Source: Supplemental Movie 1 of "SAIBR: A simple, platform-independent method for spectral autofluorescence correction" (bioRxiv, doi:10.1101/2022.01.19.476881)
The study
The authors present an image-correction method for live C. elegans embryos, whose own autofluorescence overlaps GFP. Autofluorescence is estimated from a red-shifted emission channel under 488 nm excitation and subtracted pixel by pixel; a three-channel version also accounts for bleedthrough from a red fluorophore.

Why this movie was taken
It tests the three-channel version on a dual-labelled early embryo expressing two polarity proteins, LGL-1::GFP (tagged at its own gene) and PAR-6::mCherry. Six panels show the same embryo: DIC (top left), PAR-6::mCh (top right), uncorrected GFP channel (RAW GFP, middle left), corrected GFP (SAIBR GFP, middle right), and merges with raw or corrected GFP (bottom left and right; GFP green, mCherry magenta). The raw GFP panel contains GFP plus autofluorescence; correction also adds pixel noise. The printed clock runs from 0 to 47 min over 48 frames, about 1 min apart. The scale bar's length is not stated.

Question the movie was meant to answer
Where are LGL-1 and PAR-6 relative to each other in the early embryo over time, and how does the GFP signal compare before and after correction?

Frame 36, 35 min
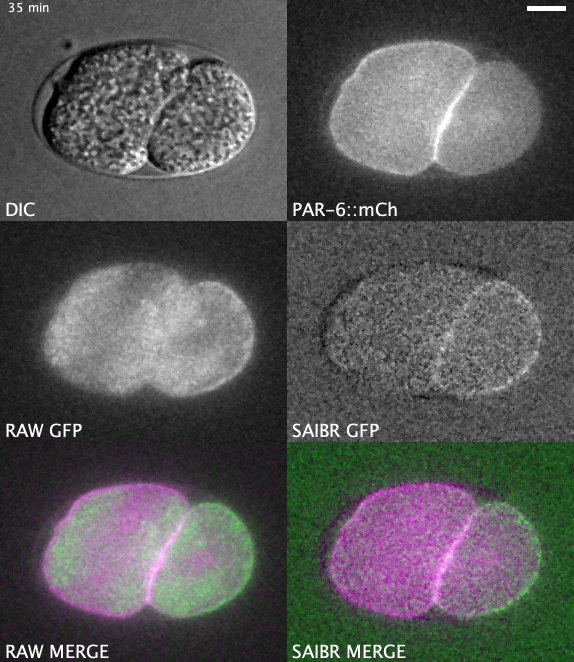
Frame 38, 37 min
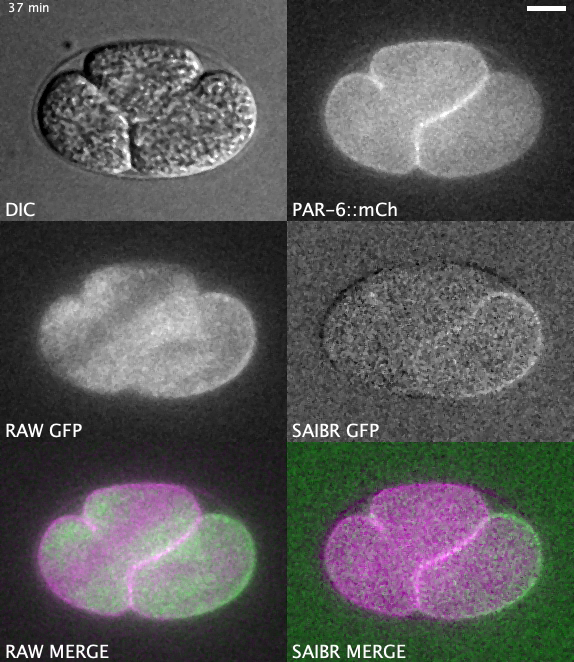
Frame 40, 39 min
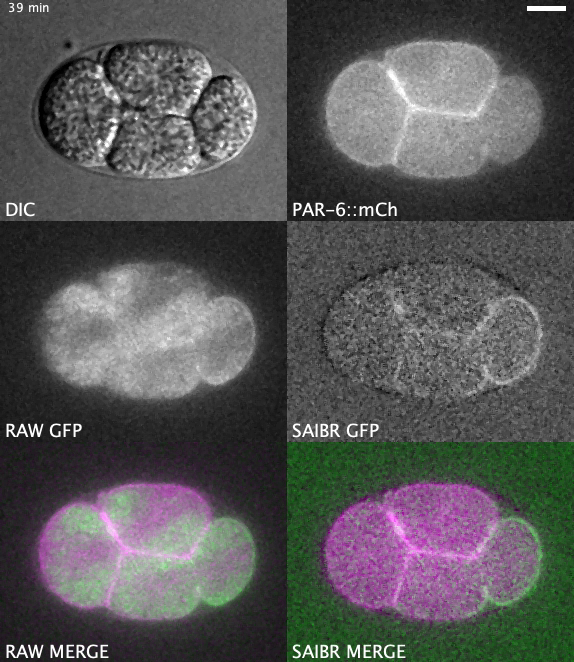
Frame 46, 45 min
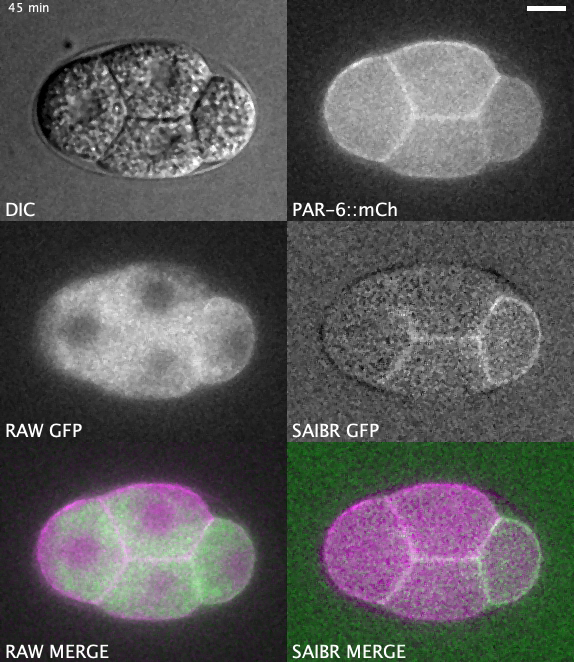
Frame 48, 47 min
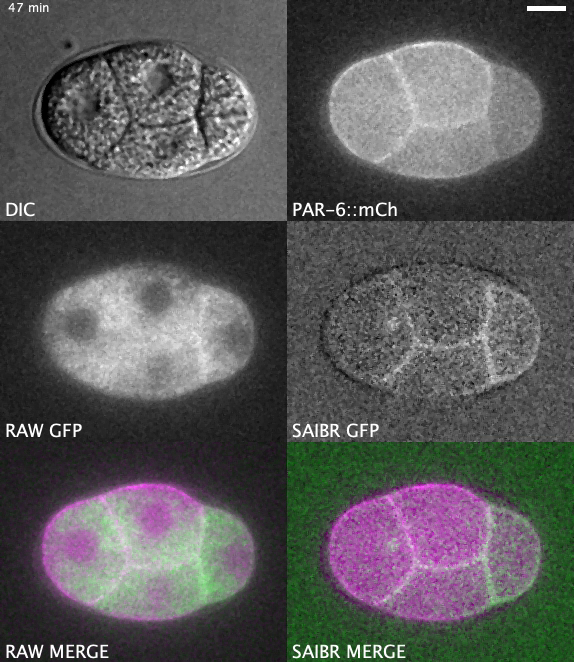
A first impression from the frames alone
Inner-contact LGL-1 depends on which cells touch: strong lines at EMS contacts, only a weak or punctate signal between the two AB daughters. Frames: corrected GFP forms continuous lines on ABp-EMS and ABa-EMS, clearest at 45 to 47 min, when PAR-6 there is low. The ABa-ABp contact carries more PAR-6 but shows mainly one spot and a faint line. Ordinary mCherry bleedthrough predicts the opposite ranking, and so would equal LGL-1 loading by all somatic cells. Established: PKC-3 drives LGL-1 off membranes, and PAC-1 lowers CDC-42 activity at contacts. Inference: EMS, which inherited its membrane and cytoplasm from LGL-1-rich P1, may supply most of the LGL-1. Its contact-facing membrane would then become an LGL-1 domain as inside-outside polarity begins, while AB daughters have little LGL-1 to load.

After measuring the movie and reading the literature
Polarity protein strengthens late at EMS contacts
In one four-cell worm embryo, the corrected signal of the polarity protein LGL-1 grew over a few minutes where cell EMS touches its two AB neighbours and ended somewhat stronger there than between the two AB cells, whose contact also carried a real line and not just a spot; the cause was not tested.

First, what is missing: this is one embryo in one plane, with no four-cell PAR-6::mCherry embryo lacking GFP, no lineage-specific label and no PAC-1 or PKC-3 perturbation. The reader's cause, that EMS membrane supplies the LGL-1, is untested.

At the four-cell stage all inner contacts carry corrected LGL-1::GFP. Measured in the aligned merge panel, ABp-EMS and ABa-EMS each exceed ABa-ABp in 5 of 5 late frames (44-48), by about 1.4 and 1.6 times (265±46 and 311±41 against 189±28), but in only 1 of 5 and 2 of 5 early frames (39-43). The ranking therefore appears late; it does not hold over the whole range given. It also depends on method: a narrow window gives ABp-EMS the lead in only 3 of 5 late frames and means of 22.4, 24.7 and 30.1.

'Only weak or punctate' is wrong for ABa-ABp. Without its bright spot the line keeps 171±39, far above parallel control paths, and covers 87% of the contact. The spot lies inside ABa by frame 48; what it is was not tested.

Bleedthrough of PAR-6::mCherry is an unlikely cause: its coefficient in the corrected image is 0.14, and GFP rises at EMS contacts as PAR-6 falls. Autofluorescence is the greater worry. Raw GFP shows almost no line at these contacts, and autofluorescence is dark at contacts (Fig 1G). Nuclei, also dark in autofluorescence, do not brighten on correction (13 of 13 usable nuclei), and Fig 1G gives no contact lines without LGL-1, so the lines are probably real. The deeper dip at ABa-EMS could still inflate its lead.

The likely biology is familiar. EMS cytoplasm is brighter than both AB cells in 10 of 10 frames, P2 contacts are strongest, and EMS shows no outer-cortex peak, though eggshell over-correction makes that provisional. PAR-1 and PAR-2 are known to gather at inner contacts as PAR-6 leaves (PMC5062000). Against an EMS source: EMS was already brighter early without stronger contacts; PAR-6 also falls at ABa-ABp with no LGL-1 gain; the additive fit favours EMS late but not early; and the side of the line cannot be resolved. Contact age and contact tilt remain open.

The paper shows the movie without describing or plotting this; Beatty 2010 could not be opened. The next test is several NWG0290 embryos against BOX241 calibration embryos.

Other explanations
1. Contact age or history (about 20%). Both EMS contacts descend from the AB-P1 contact, which already had corrected GFP (182-266 in 9 of 9 frames measured). For: continuity. Against: they were not the stronger contacts at frames 39-43. Not excluded: an old contact could mature later.
2. Autofluorescence-correction error (about 15% for the ranking; below 5% for all lines). Raw GFP shows almost nothing at these contacts (late ABa-ABp +2.7, ABp-EMS +9.0, ABa-EMS +3.8) while SAIBR shows +25 to +37: the lines depend on the subtraction, and raw data do not independently support ABa-EMS over ABa-ABp. AF is dark at contacts in Fig 1G. The implied AF dip is deepest at ABa-EMS (-34) against -23 at ABa-ABp and -22 at ABp-EMS, so part of the ABa-EMS lead may be error. Against: dips at ABa-EMS are unchanged early to late (-34.5, -34.2) while SAIBR rises 29 to 37; 12 of 13 usable nuclei are raw dips of -28 to -48 yet all 13 read +1 to -13 in SAIBR. Caveat: true nuclear exclusion of LGL-1 could hide some over-correction; in ABa, whose cytoplasm is only about 10 above background, this can hide little. Fig 1G SAIBR has no contact lines without LGL-1, but in another strain with no mCherry.
3. mCherry bleedthrough (below 5% for the ranking). PAR-6 coefficient in corrected noise 0.137, i.e. about 4-7 of 25-37 units; PAR-6-rich spindle regions gave SAIBR +9, -9, -11, +6, -8, no consistent sign.
4. Contact tilt or focus (about 10%). One plane; PAR-6 widths similar late (6.3-6.7 px), which does not exclude it.
5. The spot: AB midbody remnant or granule; inference, no marker, untested.

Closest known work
Nearest opened: PMC5062000 (review): PAR-3/PAR-6/PKC-3 leave contacts and PAR-1/PAR-2 become enriched between early blastomeres; radial polarization of somatic blastomeres at the four-cell stage. Same: a posterior/basolateral-type protein on inner contacts. Different: LGL-1, and a contact-by-contact comparison over time. What is left as new is only the late grading of LGL-1 by contact, in one embryo.
- PMC13015541 (opened): LGL-1 and PAC-1 act redundantly in the embryonic epidermis; LGL-1 inhibits aPKC. Later tissue; no four-cell LGL-1 in the passages read.
- PMC6776615 (opened): PAR-6 and PAR-3 compared between ABpl's anterior and posterior contacts. Same idea that contacts differ by neighbour; no LGL-1 in passages returned.
- PMC9315406 (opened): lgl-1 mRNA, not protein at contacts.
- PMC2976283 (Beatty 2010) and PMC2670547 (Anderson 2008): could not be opened. A prior description of LGL-1::GFP at these stages is therefore not excluded.

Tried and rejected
- Narrow window in separate panels: ABp-EMS over ABa-ABp in only 3 of 5 late frames. The panels are offset about 1 px and the window misses part of the line, so the merge panel was preferred; the weaker result is still reported as evidence that effect size depends on method.
- Which cell owns the line, by sub-pixel offset: rejected; registration too uncertain.
- PAR-6-rich outer cortex as no-LGL control: weak because of eggshell over-correction; spindle regions and noise coefficient used instead.
- Of 15 nuclear measurements (3 cells x 5 frames), 2 missed the nucleus (ABp frame 44, EMS frame 48) and were dropped.
- Null paths: random lines mean -5, 95th percentile 52, maximum 86; parallel paths 95th percentile 38. All contact lines exceed them.

